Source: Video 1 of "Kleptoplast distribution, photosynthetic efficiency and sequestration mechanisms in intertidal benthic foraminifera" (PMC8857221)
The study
The authors compare two shallow-water benthic foraminifera, Haynesina germanica and Elphidium williamsoni, which feed on diatoms and keep their chloroplasts (kleptoplasts). They combine feeding observations, shell (test) morphology, electron microscopy, pigment analysis and single-cell imaging of photosynthesis.

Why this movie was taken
It records the feeding behaviour of live H. germanica, collected from an intertidal mudflat in Bourgneuf Bay, France. A healthy specimen was placed in a small sedimentation chamber of artificial seawater and given diatoms from natural mudflat biofilms. It was viewed on an inverted light microscope (x50) with an SLR camera, in natural colour with no stain or fluorescent marker. Single panel: the large dark body is the foraminifer; it can extend thread-like pseudopodia; diatoms lie around it. The methods give one image every 15 s, played at 5 images per second; no clock is printed, so the interval in this file is not confirmed. Scale bar 250 µm.

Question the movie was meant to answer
How does H. germanica interact with the diatoms around it, and where on its test does any handling or feeding take place?

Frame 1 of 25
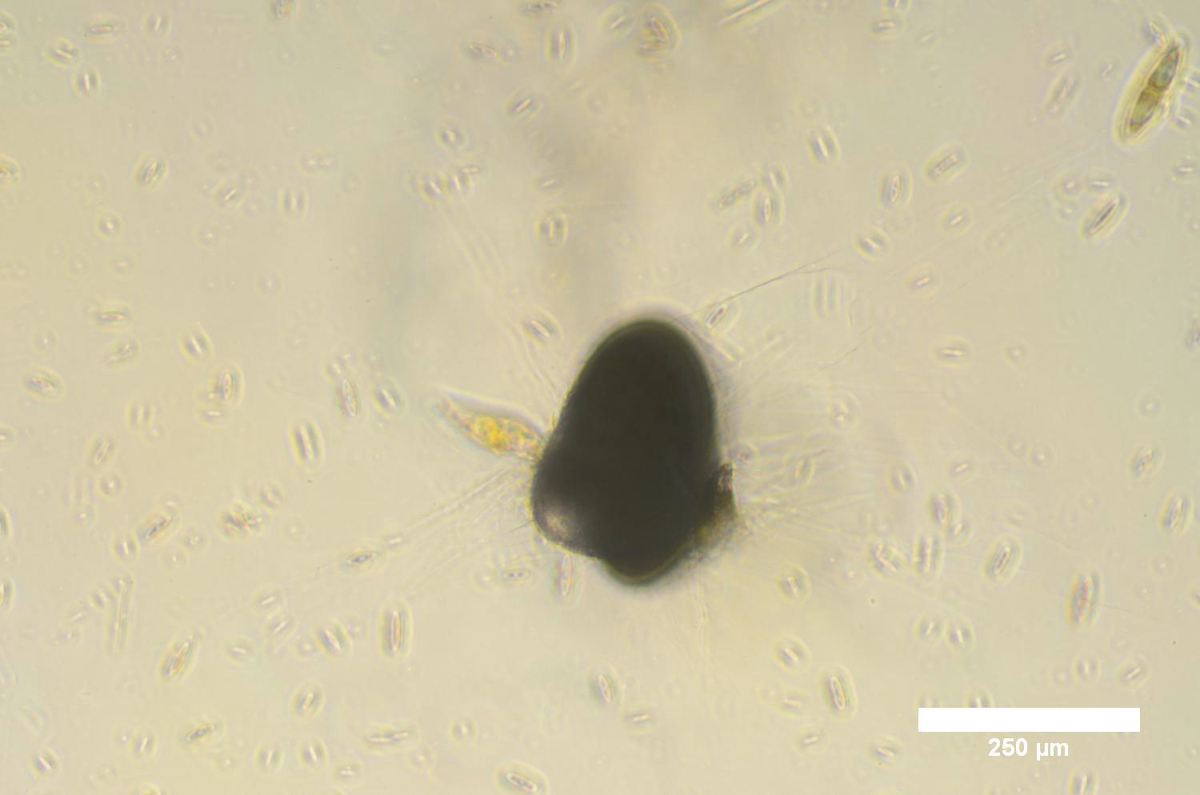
Haynesina germanica is a single cell inside a chambered calcite test, about 300 µm long here and opaque in transmitted light. It works on its surroundings through reticulopodia, thin branching strands of cytoplasm. In foraminifera generally, microtubules support these strands and motors carry membrane and particles along them in both directions, so the same network can anchor, pull and gather food. Diatoms are this species' source of both food and chloroplasts, but the plastids sit behind a silica frustule that must be opened or emptied first. In H. germanica, conical teeth and tubercles line the aperture and umbilical area, and earlier work reports diatoms cracked outside the test with their help [PMC3866275]. The movie tests whether prey is brought to a particular part of the test and worked on there.

The foraminifer is already active: it has strands deployed on several sides, with a dense fan on the flank away from the large diatom and bundles on either side of that diatom. This prey, with about 130 µm of its length exposed, has one tip against the test beside an indentation, possibly near the aperture. Its golden contents look clumped, whereas the large free diatom farther away keeps elongate plastids along its walls. The held cell may therefore already be damaged, though a species difference could also explain this. Capture preceded filming; one frame cannot show pulling or plastid removal.

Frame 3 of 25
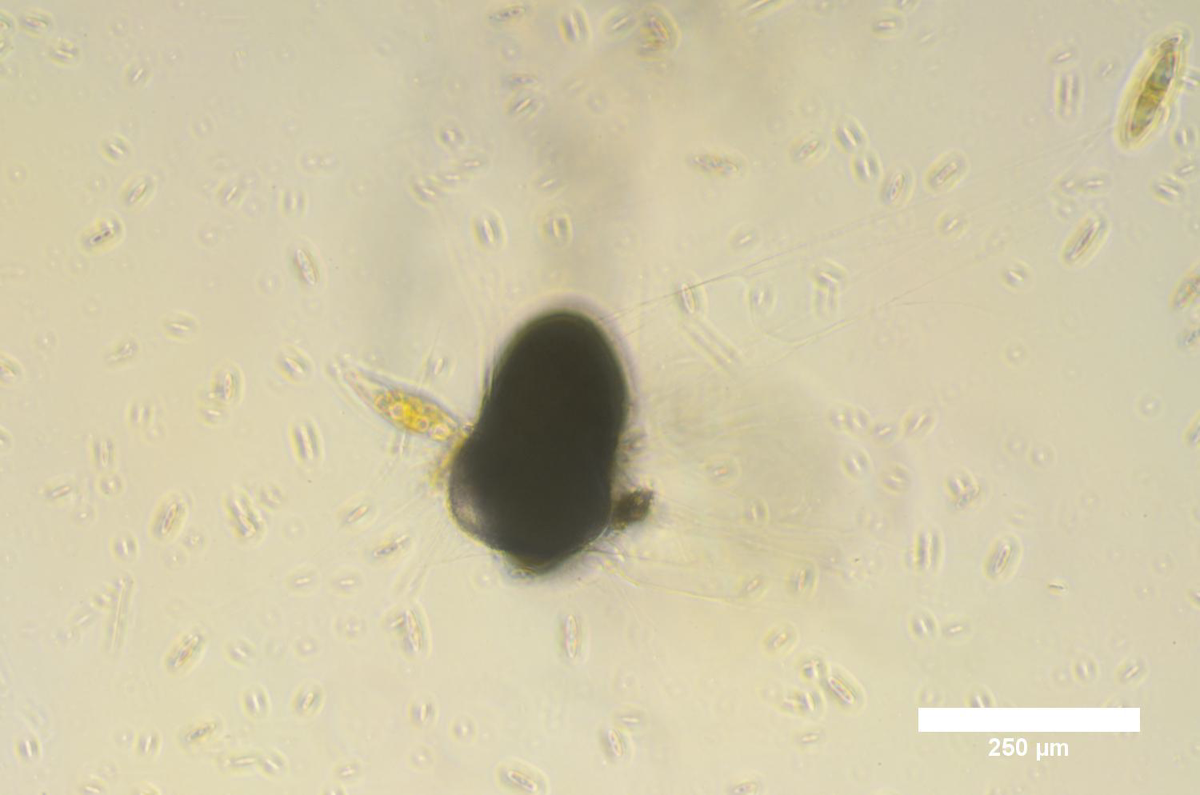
The foraminifer is crawling and carrying its prey with it. The test advances about 100 µm toward the side holding the diatom, at a similar pace in both steps, while the large free diatom stays put, so this is not stage drift. Strands anchored ahead and shortening probably haul the test, while long thin strands still trail behind it. The outline becomes more waisted and the dark clump on the trailing flank stands clear, so the test is also turning or tilting.

The diatom keeps one tip at the indentation throughout, which indicates a firm hold. Its contents now appear as rounded, droplet-like bodies within the golden mass, and similar golden material lines the test margin beside the contact. This could be diatom cytoplasm or plastids leaking out and being gathered by the reticulopodia. However, rotation could simply have brought existing material into view, and neither frustule breakage nor uptake into the test is visible.

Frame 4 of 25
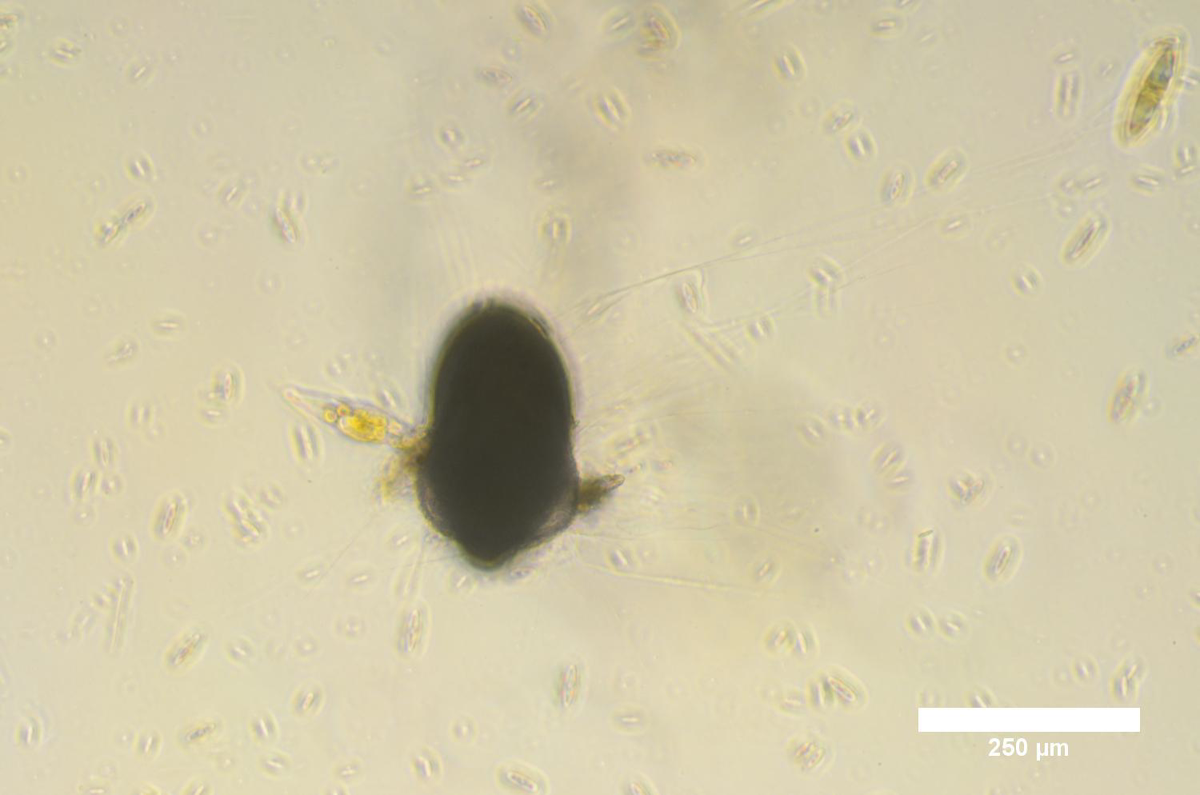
The foraminifer keeps crawling in the same direction, another 50-60 µm, and the case for diatom contents escaping at the held end is now stronger. Golden material at the contact has become a ragged plume standing clear of both frustule and test, so rotation alone no longer explains it well. Inside the diatom, a compact central mass and a few separate droplets remain, with only a narrow strand of contents toward the held tip. The likeliest reading is that the frustule is open there and the reticulopodia are gathering cytoplasm and plastids; neither the breach nor uptake is resolved.

Test and diatom turn together by several degrees, indicating a fairly rigid grip. Such turning could lever the prey against the test, though it may just be a by-product of crawling. The trailing clump also moves with the test and now shows a pointed tip, so it could contain another diatom.

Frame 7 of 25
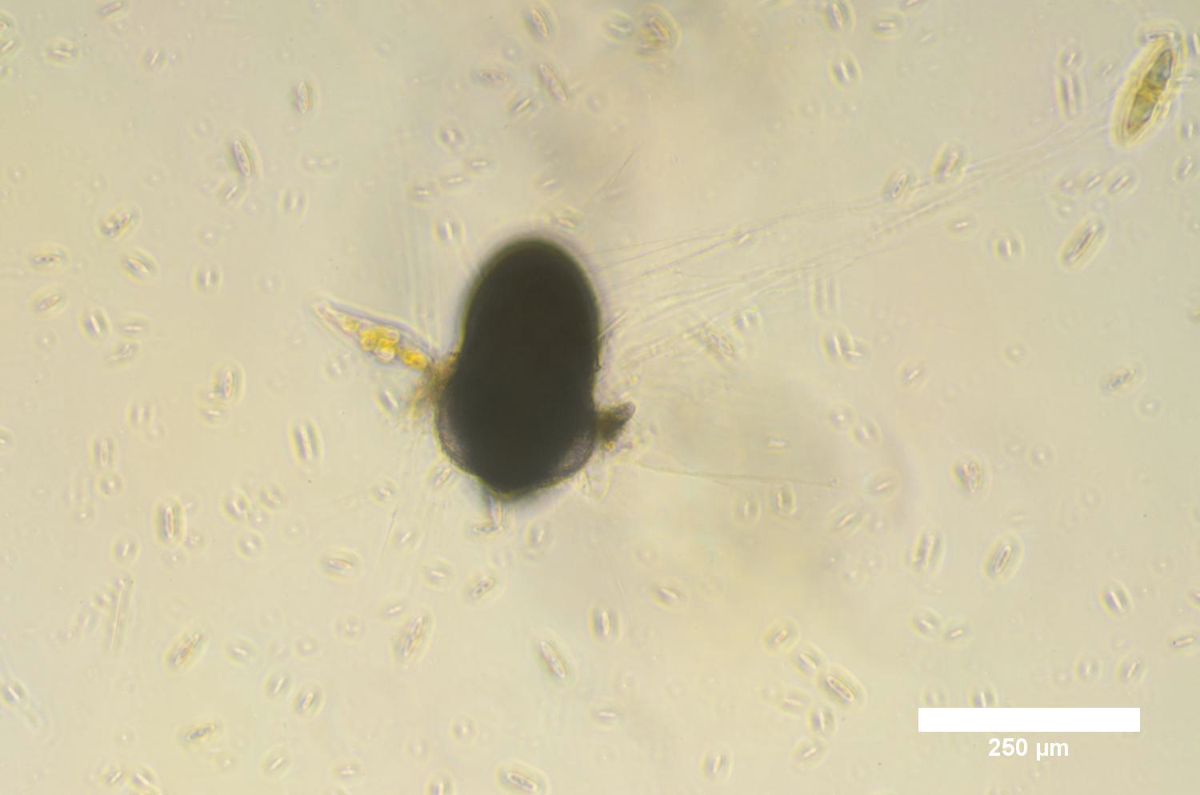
The diatom's contents are being redistributed toward the end held by the foraminifer. The compact central mass first stretches toward the held tip, then becomes a lobed chain of golden bodies that reaches the contact. The frustule keeps much the same exposed length, so the contents move relative to a shell that is not itself being drawn in. Reticulopodia reaching inside and hauling out cytoplasm and plastids would explain this, though a roll of the frustule could contribute. The plume persists at the same indentation, but entry into the test remains unseen.

The foraminifer has also changed course. After a small step along its long axis, it moves obliquely away from the prey side, about 80 µm in all. Long strands running toward the large free diatom become more numerous and straighter, so those I described as trailing now probably carry tension and help haul the test. That diatom barely moves, so whether they are anchored to it or to the substrate is unclear. Both prey and opposite clump travel along.

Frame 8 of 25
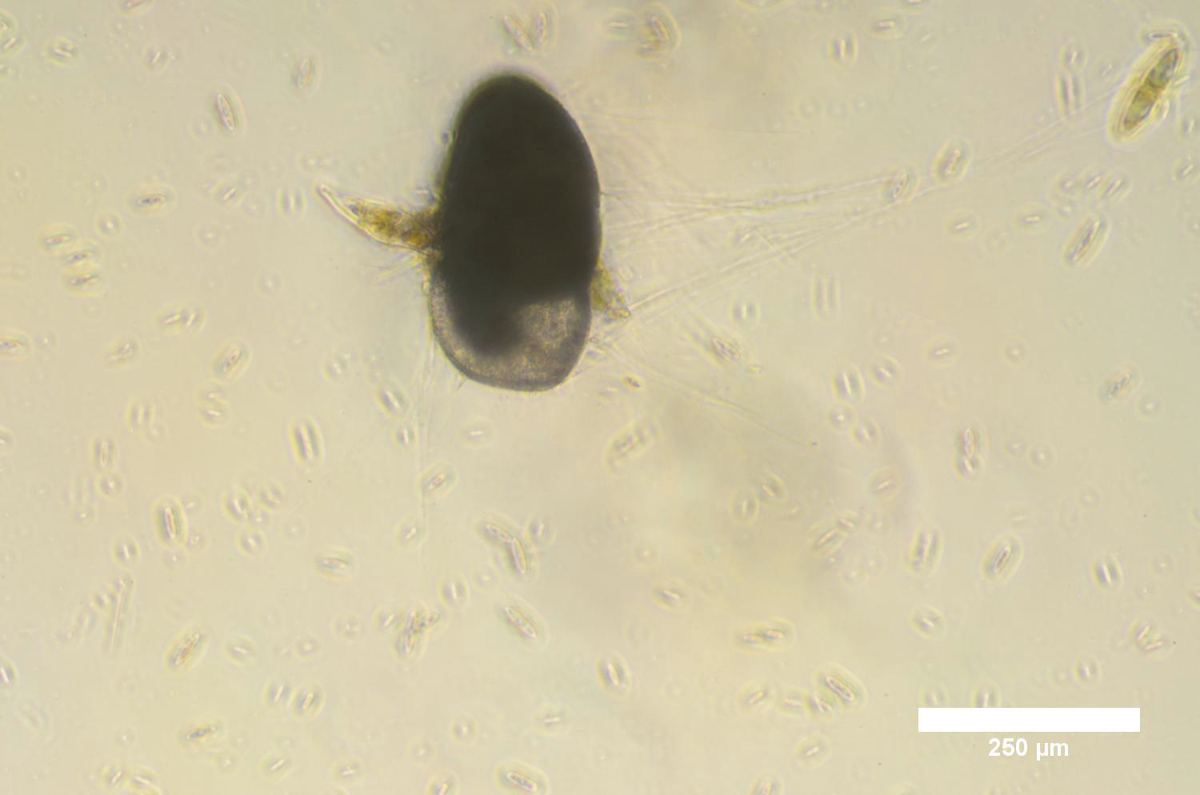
The foraminifer rolls as it makes its largest move so far, roughly 130-150 µm along its long axis, carrying prey and opposite clump with it. Strands that extended ahead on the prey side in the previous frame lie along this route, so their shortening probably supplied the pull.

The roll lengthens the test's outline and reveals a broad translucent chamber at the trailing end, probably a young, thin-walled one holding little dense cytoplasm. The prey and the clump, now visibly golden-brown and so probably algal, sit on opposite flanks near this chamber's boundary. If this is an edge-on view of the coil, both could lie near the umbilical or apertural areas, where the tubercles are.

The diatom now looks bowed, so it has rolled or been twisted in the grip. Its free tip is clear silica, with contents packed toward the held end. That fits continued extraction, but the new viewing angle weakens any comparison, and uptake remains unseen.

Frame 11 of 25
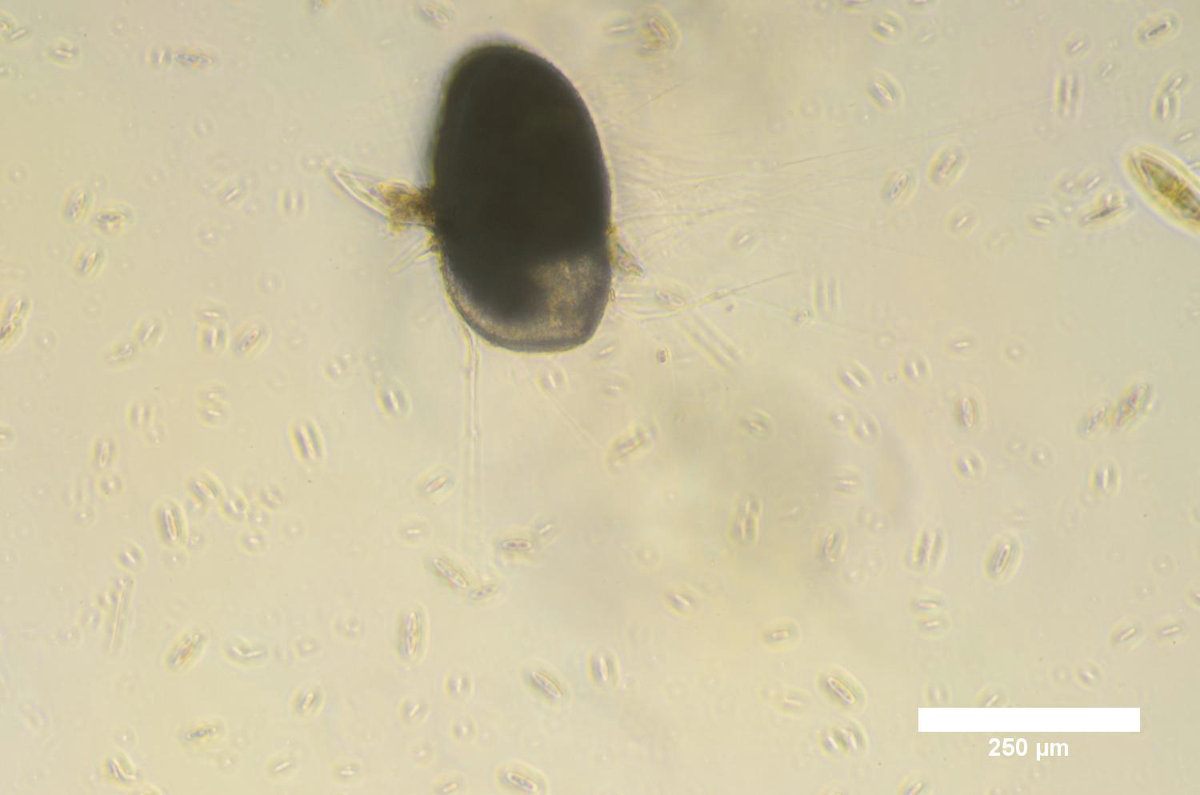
The foraminifer is probably still emptying its prey, and the evidence is now stronger because the test shows nearly the same face as before. The diatom's outer half is clear silica, while the golden contents are packed into a shorter, ragged mass against the same indentation. The frustule twists and foreshortens on the way, so not all of the change is transport, and entry into the test is still unseen. The opposite clump has become smaller and paler, through removal or through turning behind the test.

Crawling is no longer one-way: the test first advances 60-70 µm along its long axis, then slips partly back. Meanwhile the thick bundles give way to a broad fan of finer strands, and a strand behind the test becomes more distinct. The balance of pull has probably shifted as the network reorganises.

The large free diatom pivots and moves off about 100 µm, probably by raphe-driven gliding, so it was not firmly tethered; substrate anchorage now looks likelier.

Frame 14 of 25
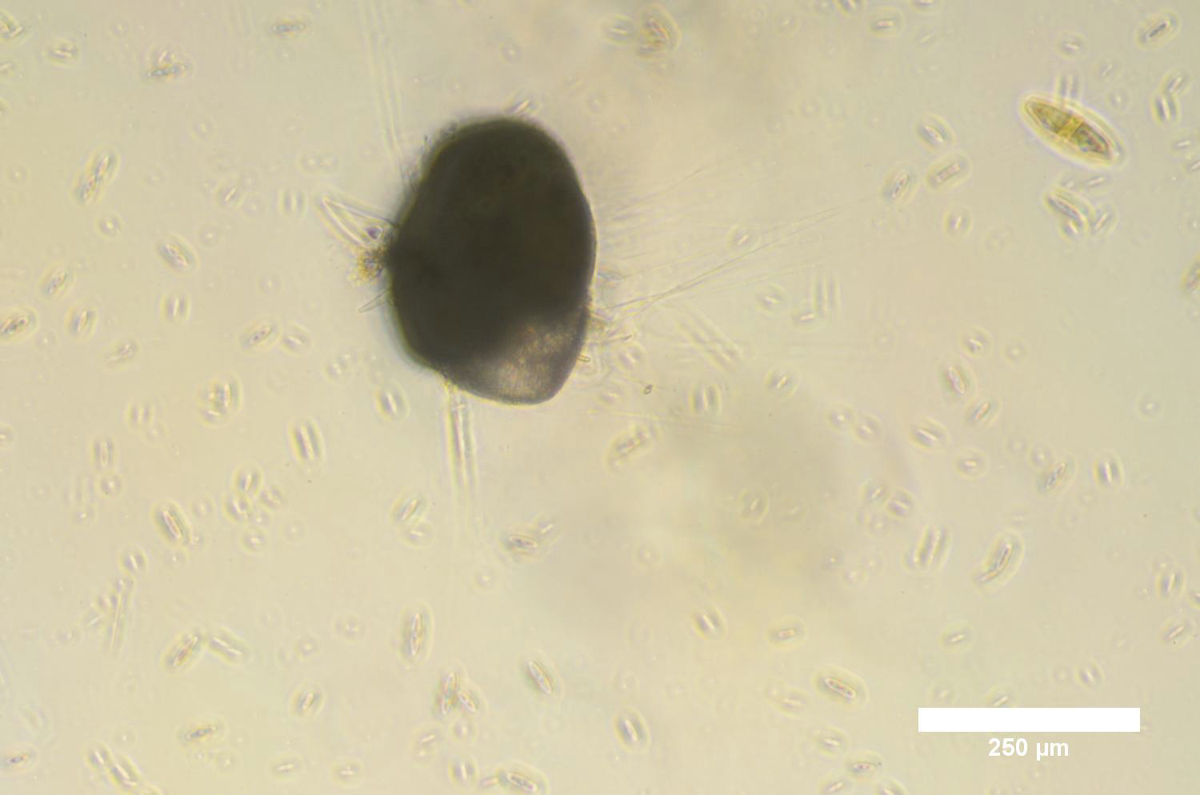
The foraminifer has cleared most of the exposed frustule of its large prey. The frustule is now almost all clear silica with one small dark droplet, perhaps lipid, and the golden contents have dwindled to a ragged tuft outside it at the same indentation. The first retreat of the contents comes before the test turns, which fits continued extraction. Most of the decline, however, accompanies a roll that also hides part of the inner frustule, so it does not show uptake. A slim, clear, blunt-ended frustule stands out beside the tuft, so smaller diatoms may be handled here too. The opposite clump shrinks as well, from a golden wedge to a few slender fragments, possibly emptied small diatoms; that would suggest a second handling site. Along a strand on that flank, a tiny diatom lies about 95, 60 and then 45 µm from the test in successive frames, as if reeled in, though gliding or different cells could explain this.

The slip back now becomes a reversal: the test rolls to a broader face and shifts 60-70 µm toward its translucent chamber, mostly in one step. The straight bundle at that end thickens, consistent with a new hauling line, while bundles on the far flank assemble and partly thin again.

The large free diatom glides back about 120 µm, then pivots nearly in place, which supports independent gliding.

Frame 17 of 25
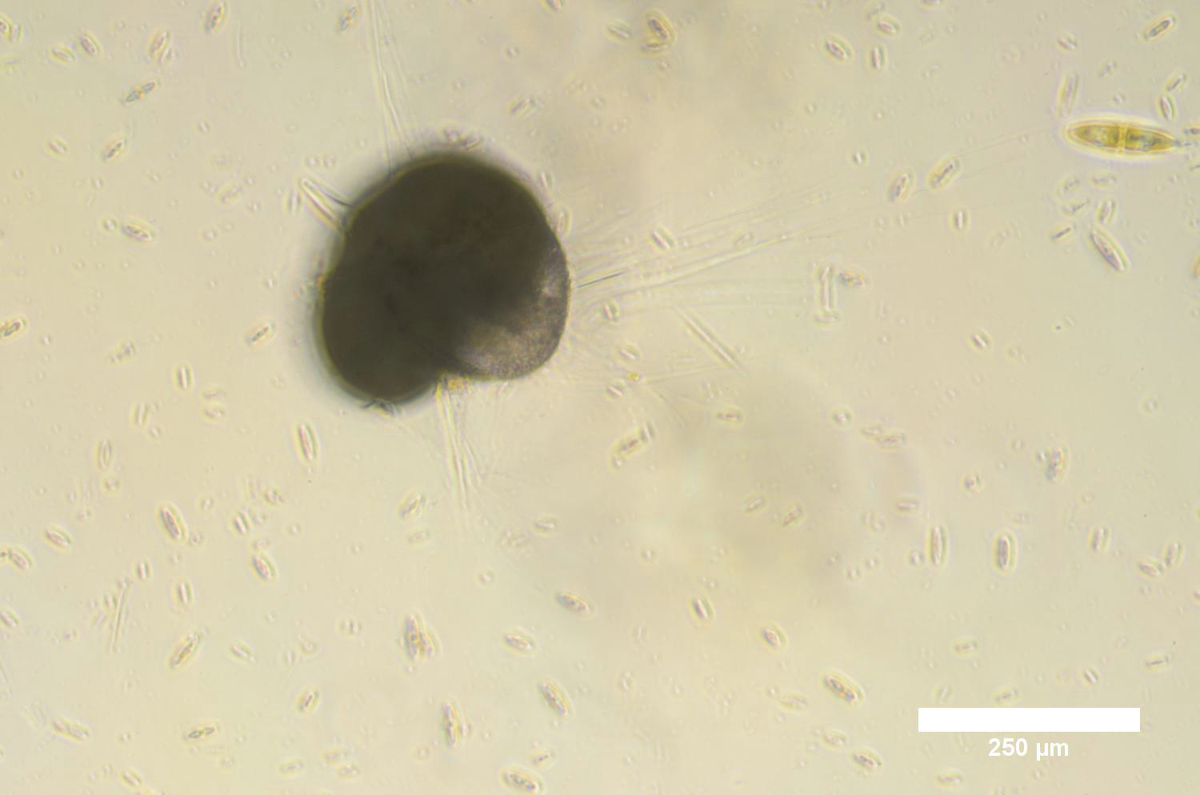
The foraminifer rolls onto one side, revealing how prey handling relates to its coil. Its outline becomes broad and notched, with the translucent chamber on one side of the notch; this is probably the last chamber in near side view. A strand bundle emerges from the notch with golden material at its base, as expected if the aperture lies there, at the foot of the last chamber.

The clear frustule travels with the test, but its held end disappears behind the broad face. That favours a grip near the umbilicus rather than the outer margin, and I would now lean away from my early suggestion of the aperture. The golden tuft shrinks to a trace as the flank turns away, so this is not evidence of uptake. The material at the notch could be transferred prey or a separate catch.

Most of the roll occurs in the middle step, with a sideways shift of about 50 µm. The strands beside the last chamber become a denser fan, while the notch bundle gains fine side branches, so the network keeps rebuilding as it moves the test. The focus also changes, which exaggerates some of this sharpening.

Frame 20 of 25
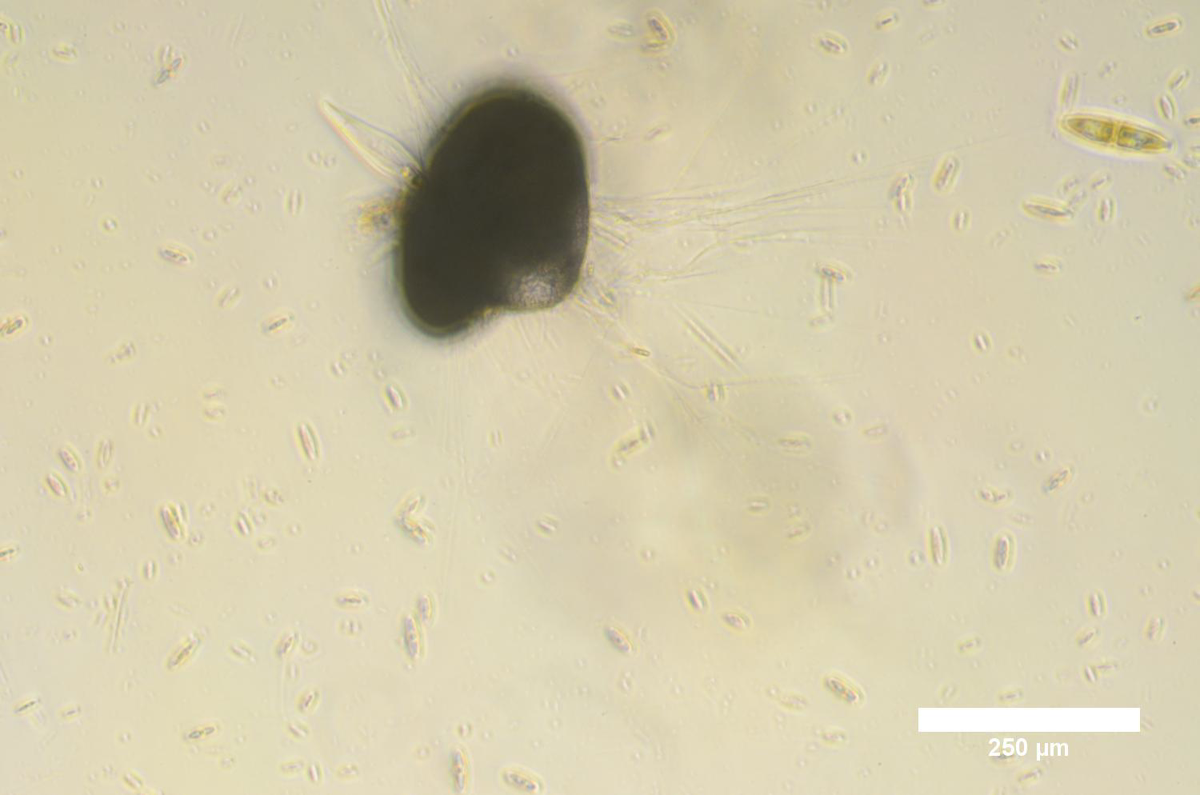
The foraminifer rolls back toward a narrower view, showing that it still holds both the emptied frustule and golden prey material. As the flank turns outward, mainly in the last step, the frustule reappears at greater length, clear and still gripped near the waist, with strands alongside. A ragged golden mass stands beside its held end, so at least part of the decline seen by frame 14 was concealment. The cell may be keeping diatom contents outside the test, gathered in reticulopodia, but entry is still not seen.

The test also crawls steadily about 90 µm, roughly toward the strands on the side away from the notch, which probably haul it. The notch bundle thins to fine strands as the test moves away from it, consistent with retraction or release. On the last-chamber side the fan persists, and a small golden diatom shifts about 30 µm to lie along a branching strand; it may be carried, though gliding is possible.

